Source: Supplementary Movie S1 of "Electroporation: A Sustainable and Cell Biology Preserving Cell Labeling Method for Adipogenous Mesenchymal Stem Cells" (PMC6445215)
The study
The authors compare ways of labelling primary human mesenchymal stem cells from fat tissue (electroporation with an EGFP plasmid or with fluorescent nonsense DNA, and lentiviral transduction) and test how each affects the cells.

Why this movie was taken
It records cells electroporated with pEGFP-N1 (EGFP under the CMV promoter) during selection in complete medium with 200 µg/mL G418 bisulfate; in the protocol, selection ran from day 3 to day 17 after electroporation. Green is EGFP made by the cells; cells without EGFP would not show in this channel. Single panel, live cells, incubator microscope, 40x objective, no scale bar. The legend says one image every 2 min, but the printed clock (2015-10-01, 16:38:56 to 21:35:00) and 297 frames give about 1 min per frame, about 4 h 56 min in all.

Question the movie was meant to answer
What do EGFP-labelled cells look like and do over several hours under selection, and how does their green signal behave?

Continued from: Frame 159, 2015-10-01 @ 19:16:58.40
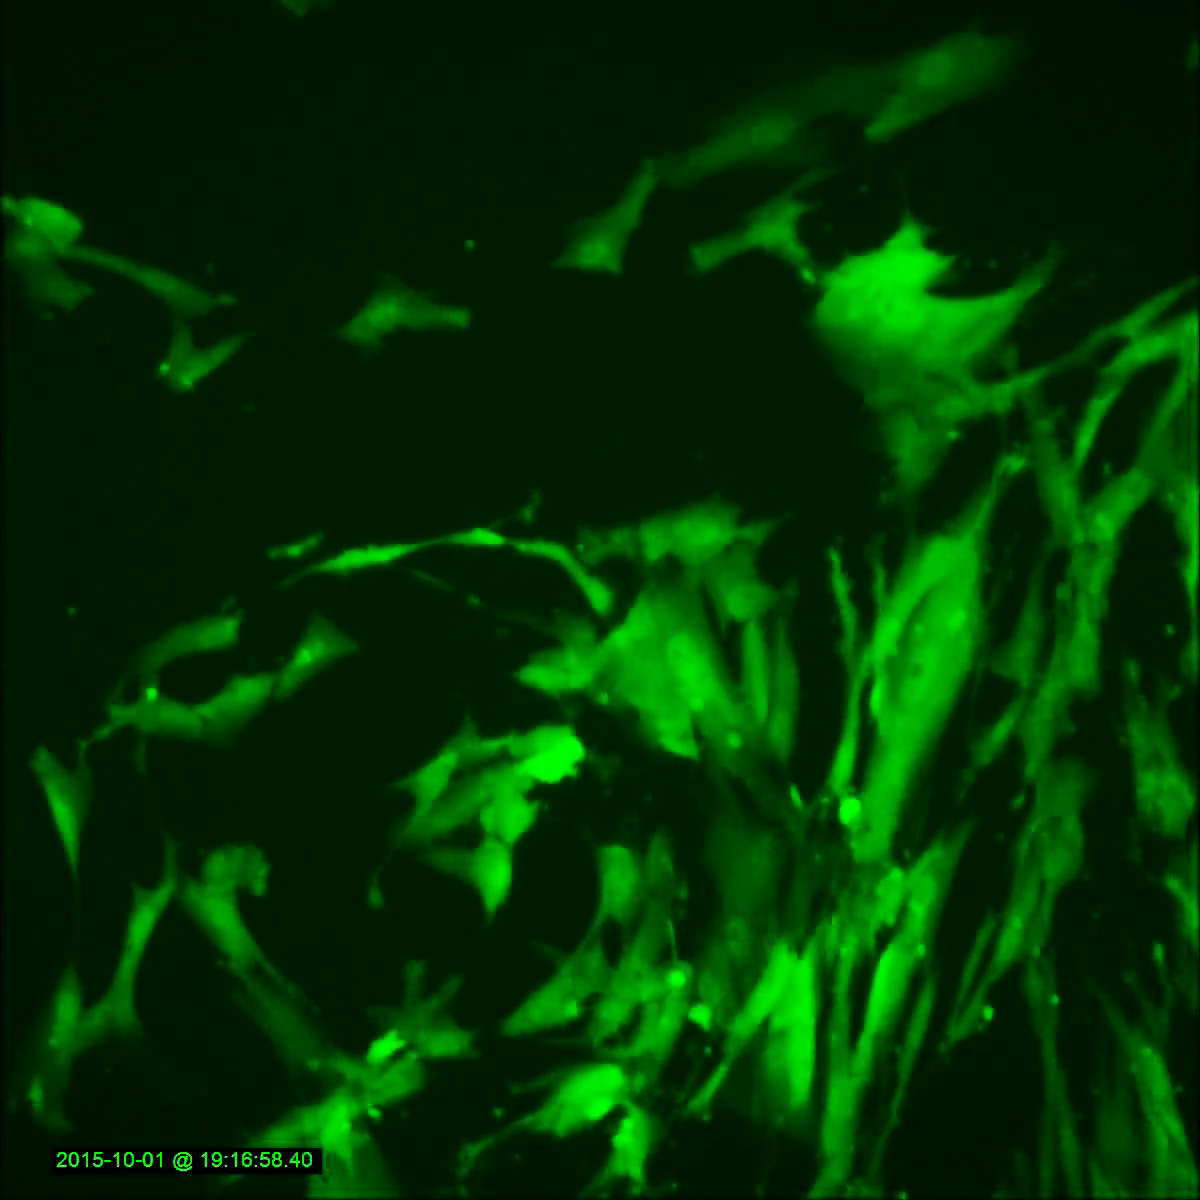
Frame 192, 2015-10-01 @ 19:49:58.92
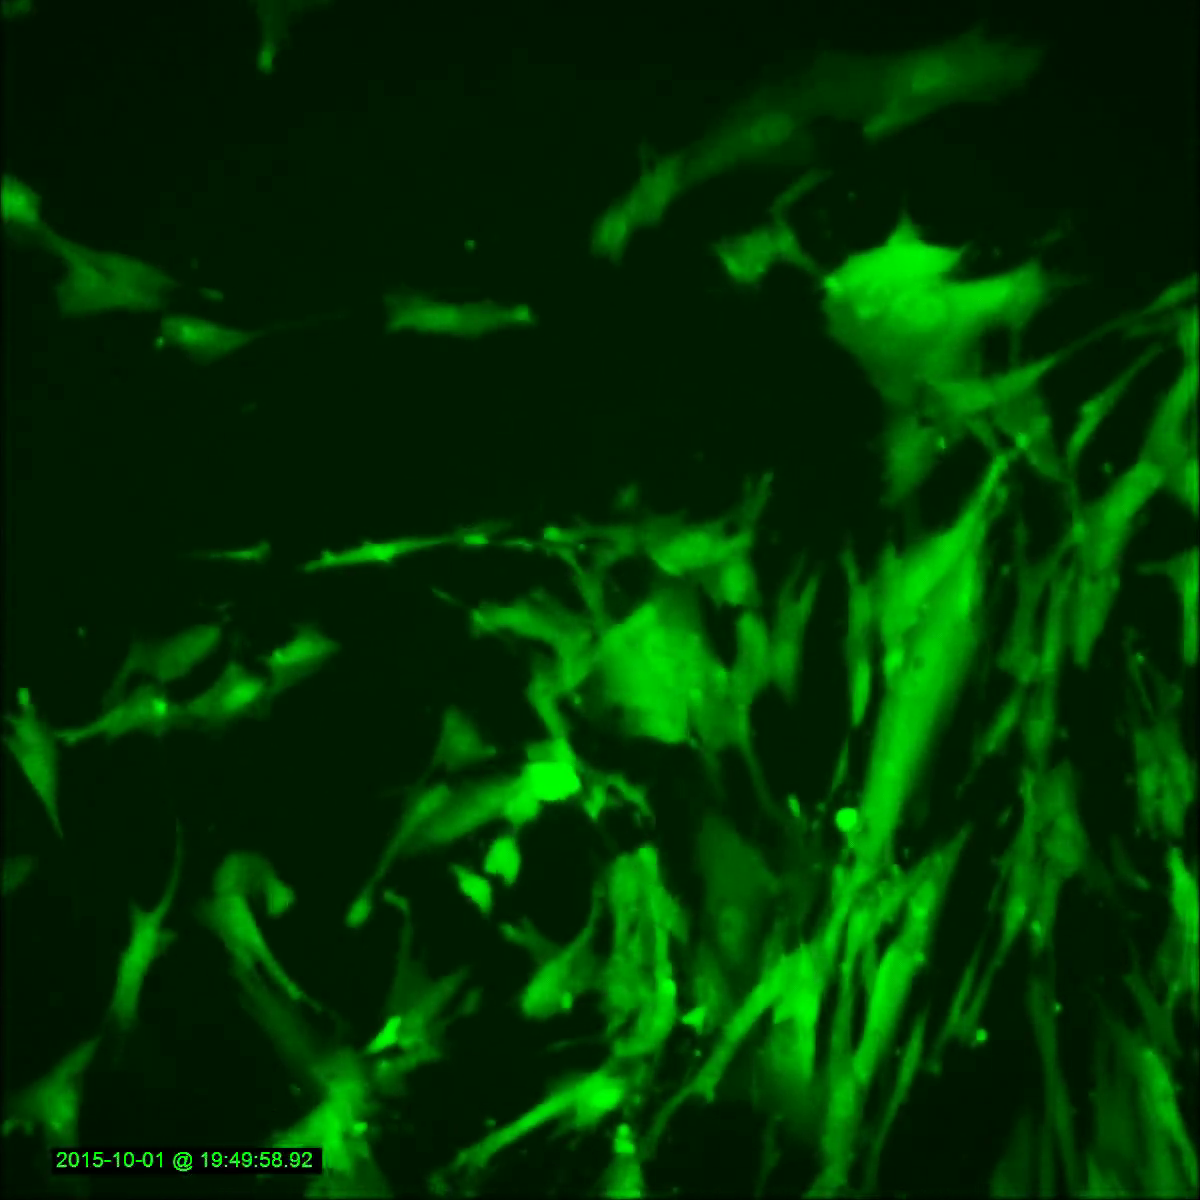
A cell just below the blebbed one divides, in open view and following the same sequence as the earlier dividing cells. It draws in its points and detaches from its neighbours, is nearly round by about 19:33, stays so until about 19:39, is dumbbell-shaped by 19:45 and forms two bodies by about 19:48. In animal cells, cortical tension and osmotic pressure drive mitotic rounding, then an actomyosin ring cleaves the cell; here chromosomes are unlabelled, so the stages are inferred from shape. Both daughters are bright, as expected when cytoplasmic EGFP is partitioned, and look slightly angular, perhaps starting to respread. Labelled cells can therefore still complete division under G418, although that does not prove stable plasmid integration.

The blebbed cell keeps its lobe for over an hour without dividing, while branched processes appear beside it and a cell above reaches down to it. The ball in the bundle is now left behind by its spindle as a smooth sphere with about a quarter of the area of the rounded mitotic cell, so it is more likely a cell fragment or a small dying cell than a cell in mitosis.

The spindle's bulge against the flat neighbour thins to a beaded strand, which again favours cytoplasmic redistribution. Elsewhere, the V-shaped cell straightens into a spindle and the isolated cell to its right elongates and advances.

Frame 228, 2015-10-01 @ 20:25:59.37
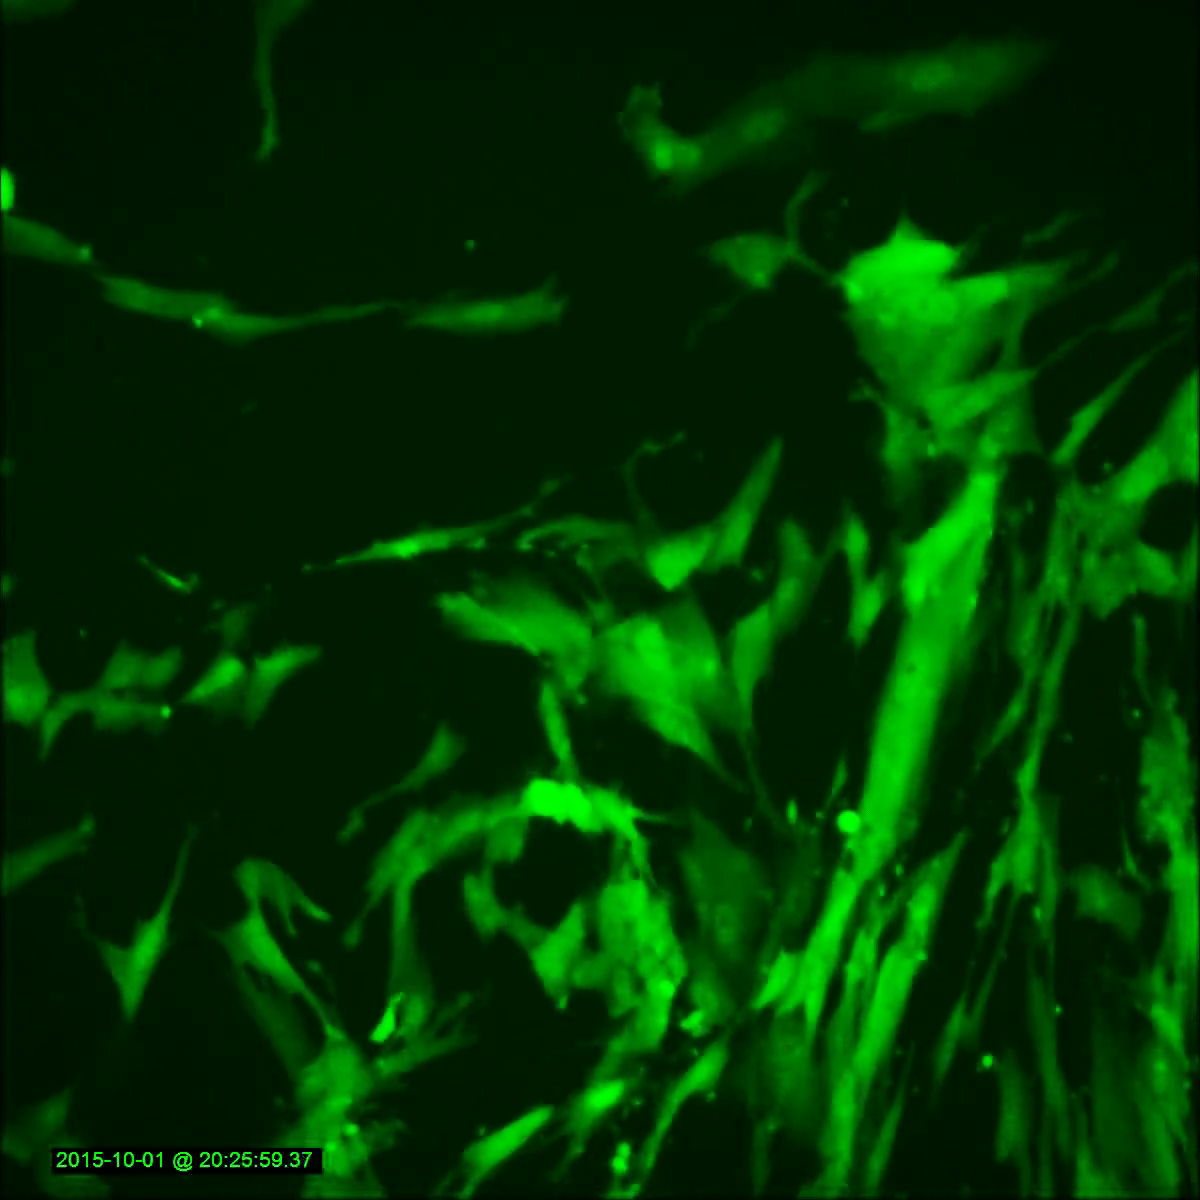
The two new daughters respread and part, which confirms the division just described. Still compact at 19:50, they become broader, angular and dimmer by about 20:02, then separate: one settles against the spindle above, while the other elongates and by 20:26 reaches a neighbour below. Rebuilding adhesions and protrusions after cytokinesis would do this, with the dimming best explained by flattening rather than EGFP loss.

The blebbed cell now seems to recover some spread: its lobe lengthens into a knobbly ridge, and fine spikes extend from the adjoining cytoplasm after about 20:14. This weakens the case for apoptosis, although the spikes could belong to an overlapping cell.

At the end of the long, dim group near the top, a cell turns. A thin side branch, already present at 19:50, lengthens and thickens by about 20:16; only then does the old tip withdraw, mostly between 20:20 and 20:23. The new front therefore forms before the old one is lost, as expected if Rac-driven protrusion at the branch precedes contraction of the former front. In the upper left, the wedge stretches into a spindle, and the cells now form an end-to-end line reaching the formerly isolated cell. EGFP persists.

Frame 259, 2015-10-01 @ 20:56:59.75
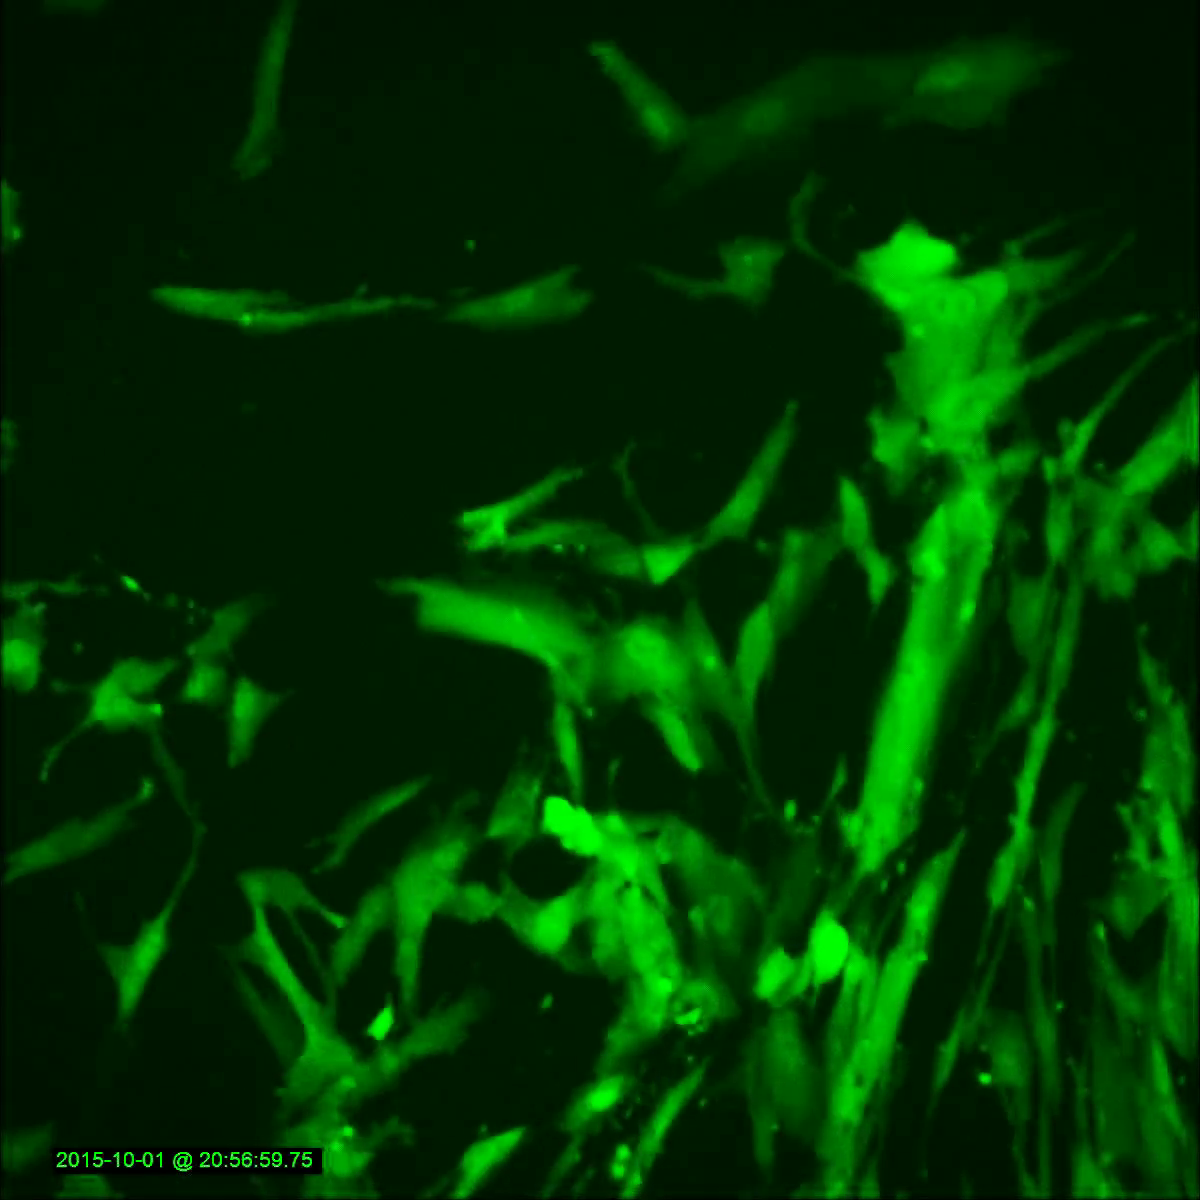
A cell in the dense bundle pulls in from its spindle shape and thickens, probably entering mitosis. It is still elongated at 20:31, oval by about 20:41 and a bright, rounded body by 20:57. The earlier dividing cells rounded in a similar way, but no furrow has formed here, so detachment or dying remains possible; the brightening probably reflects thickening rather than new EGFP.

Nearby, the bright sphere left behind in the bundle loses its shine. Stable for about 80 minutes, it dims from about 20:51 and is only a faint patch by 20:57, although the cells around it keep their signal. Membrane rupture with leakage of soluble EGFP would do this; flattening, engulfment or drifting out of focus are alternatives.

The blebbed cell's knobbly ridge shortens again into a compact lobe, so recovery is not established, although cytoplasm beside it, its own or an overlapping neighbour's, broadens into a sheet.

Above it, the beaded spindle loses much of its long tail by 20:31 and then shortens slowly as it becomes forked. Such a fast-then-slow retraction fits adhesion release followed by contraction. The broad cell below extends a pointed process from its blunt front. Near the top, the turning cell keeps its side branch as a straight new axis, and the upper-left line breaks as its end cell withdraws after about 20:41. EGFP persists elsewhere.

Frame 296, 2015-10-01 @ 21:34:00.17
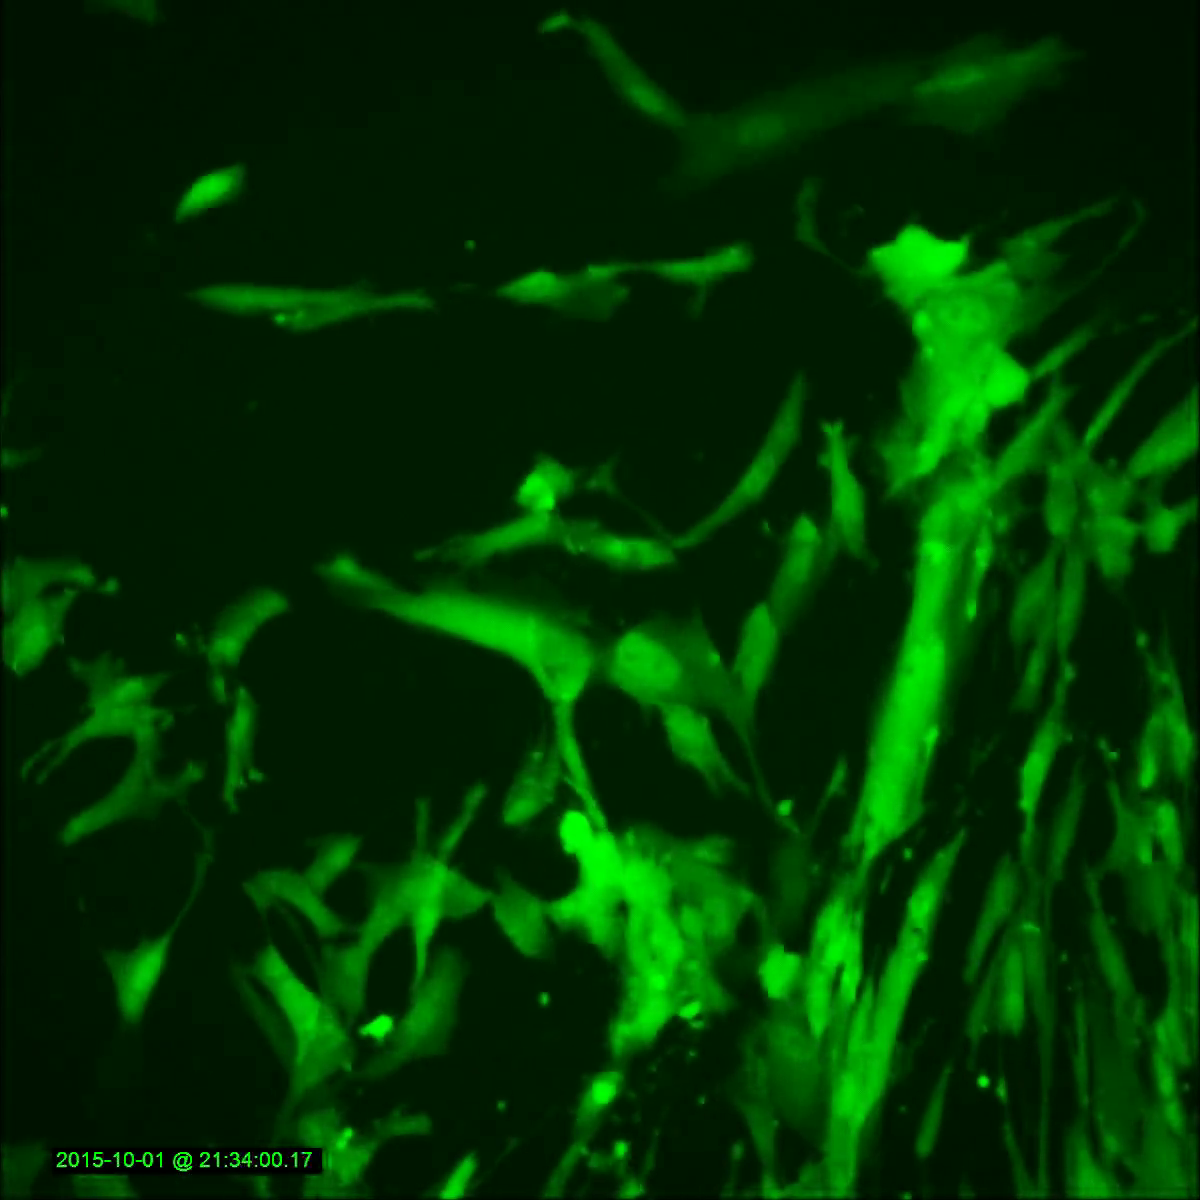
The thickened cell in the dense bundle divides, bearing out the mitotic entry suggested earlier. Rounded at 20:57, it lengthens by about 21:03, shows two bright bodies by 21:09, then flattens and dims among its neighbours by 21:15. Cytokinesis followed by rapid respreading explains this better than death, though crowding soon hides the daughters' outlines and DNA is unlabelled.

Elsewhere, contraction outpaces spreading in two cells. The isolated spindle at the upper left loses most of its length between 21:09 and 21:15, probably as its rear adhesions release, and ends as a short, brighter body. The upper part of the forked spindle gathers into a compact knob by about 21:15 and stays so, which could be retraction, mitotic entry or early injury; the lower arm stays extended and probably belongs to an overlapping cell.

The broad cell below keeps extending its pointed front as its body narrows. The upper-left line changes partners: a gap opens and widens between its left-hand cells and the formerly isolated cell, while a cell from beside the dense upper group extends a process that contacts that cell by about 21:30. The blebbed cell keeps its lobe, its fate unresolved. EGFP persists across the population, so most labelled cells retain signal and motility over these five hours of selection.

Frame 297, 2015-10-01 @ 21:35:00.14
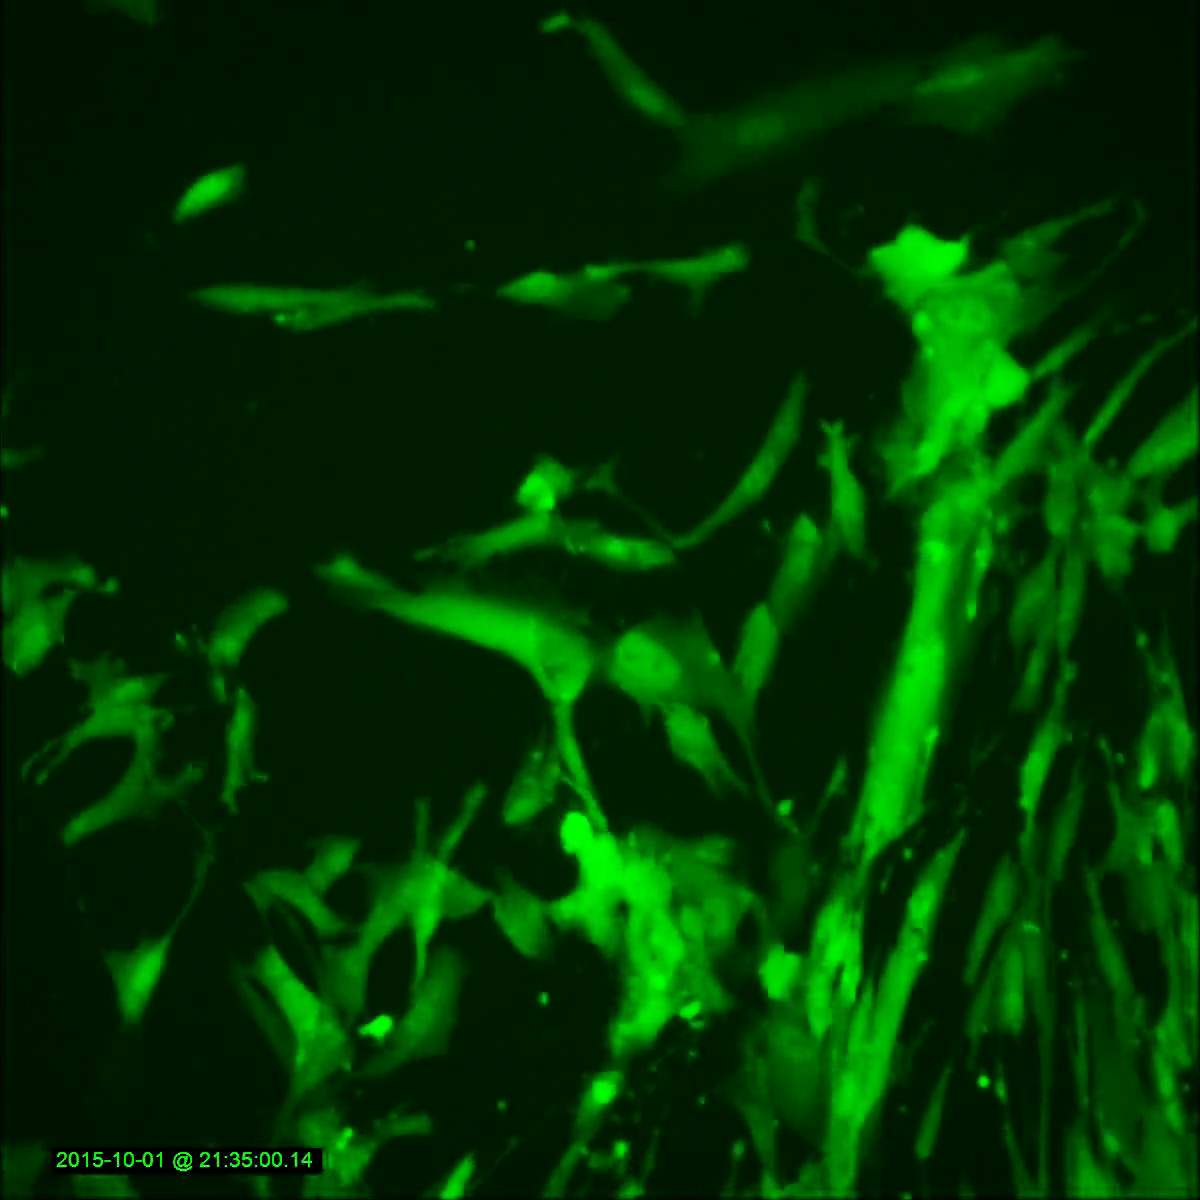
The cells do not visibly change over this last minute, as expected when crawling and shape change take many minutes. The compact knob of the formerly forked spindle neither furrows nor fragments, and the blebbed cell keeps its lobe, so one minute cannot separate retraction, mitosis and early injury in either. The short, retracted cell at the upper left also stays compact. In the upper-left line, a gap in EGFP still separates the left-hand cells from the newly joined pair on the right.

EGFP is steady from one frame to the next and still fills most cell bodies and processes. The movie therefore ends with a population that has moved, remodelled and divided, probably four times in this field, while labelled. It cannot show whether the plasmid has integrated, whether these cells will survive all of selection, or what happens to unlabelled cells, which are invisible here.

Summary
These human fat-derived stem cells carry EGFP from pEGFP-N1, while its neomycin-resistance gene can protect them from G418. At 16:38 they form an aligned bundle bordered by sparser spindles and triangles. Throughout, sparse cells extend protrusions, release their rears and contract, probably through integrin adhesions and actomyosin. A chain of cells forms by about 17:16 and opens by 17:50, so contacts are transient. Four cells round, cleave and respread: two bodies appear at about 16:55 beside a spread cell, 17:54 in the bundle, 19:48 in the open and 21:07 in the bundle. The bulbous cell broadens by 18:17, then contracts into a blebbed lobe by 18:43, and its fate stays unresolved. A bundle spindle leaves behind a small bright sphere by about 19:20, which loses its EGFP around 20:51 to 20:59. From about 19:50 the flank of the bundle facing open substrate thins out. In the population as a whole, EGFP persists to 21:35.

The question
The movie answers this partly. It clearly shows that labelled cells are mostly attached, spindle-shaped or spread, and motile (compare 16:38, 18:16, 19:16 and 20:56), and that several divide. EGFP fills bodies and processes at both 16:38 and 21:35, and the mean brightness of the labelled area falls by only about 2%; local brightening mostly accompanies cell rounding, so thickness is the likeliest cause. Because EGFP is a stable protein in other mammalian cells, five hours of signal need not mean ongoing expression or integration. Without an unselected control, a death marker or a view of unlabelled cells, the movie cannot show how G418 or electroporation changed behaviour or survival.

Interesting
First, in the three divisions whose rounding is visible, cells go from nearly round to two bodies in about 13 to 19 minutes by the clock. That looks quick beside about 52 minutes from mitotic entry to anaphase in HeLa cells, though the end points differ and A549 cells are faster (PMC3180452). The printed clock advances 1 minute per frame here but 2 minutes in the companion expansion movie, so the shorter interval is probably real. I am confident of the sequence, less of chromosome events. H2B-mCherry would test it.

Second, the formerly bulbous, now blebbed cell keeps its lobe and EGFP from 18:43 to 21:35 without visible division or fragmentation. It could be stalled, stressed or hidden by an overlapping neighbour; I am unsure which. Annexin V, a caspase reporter and a membrane-impermeant dye would distinguish injury from retraction.

Third, the small sphere left in the bundle holds its EGFP for over an hour and then loses it in about eight minutes, while its neighbours stay bright. Rupture of a cell fragment or small dying cell would leak soluble EGFP this way, but engulfment, flattening or a focus change could look similar; I am sure of the loss, not its cause. A membrane-impermeant dye with a membrane marker would test it.

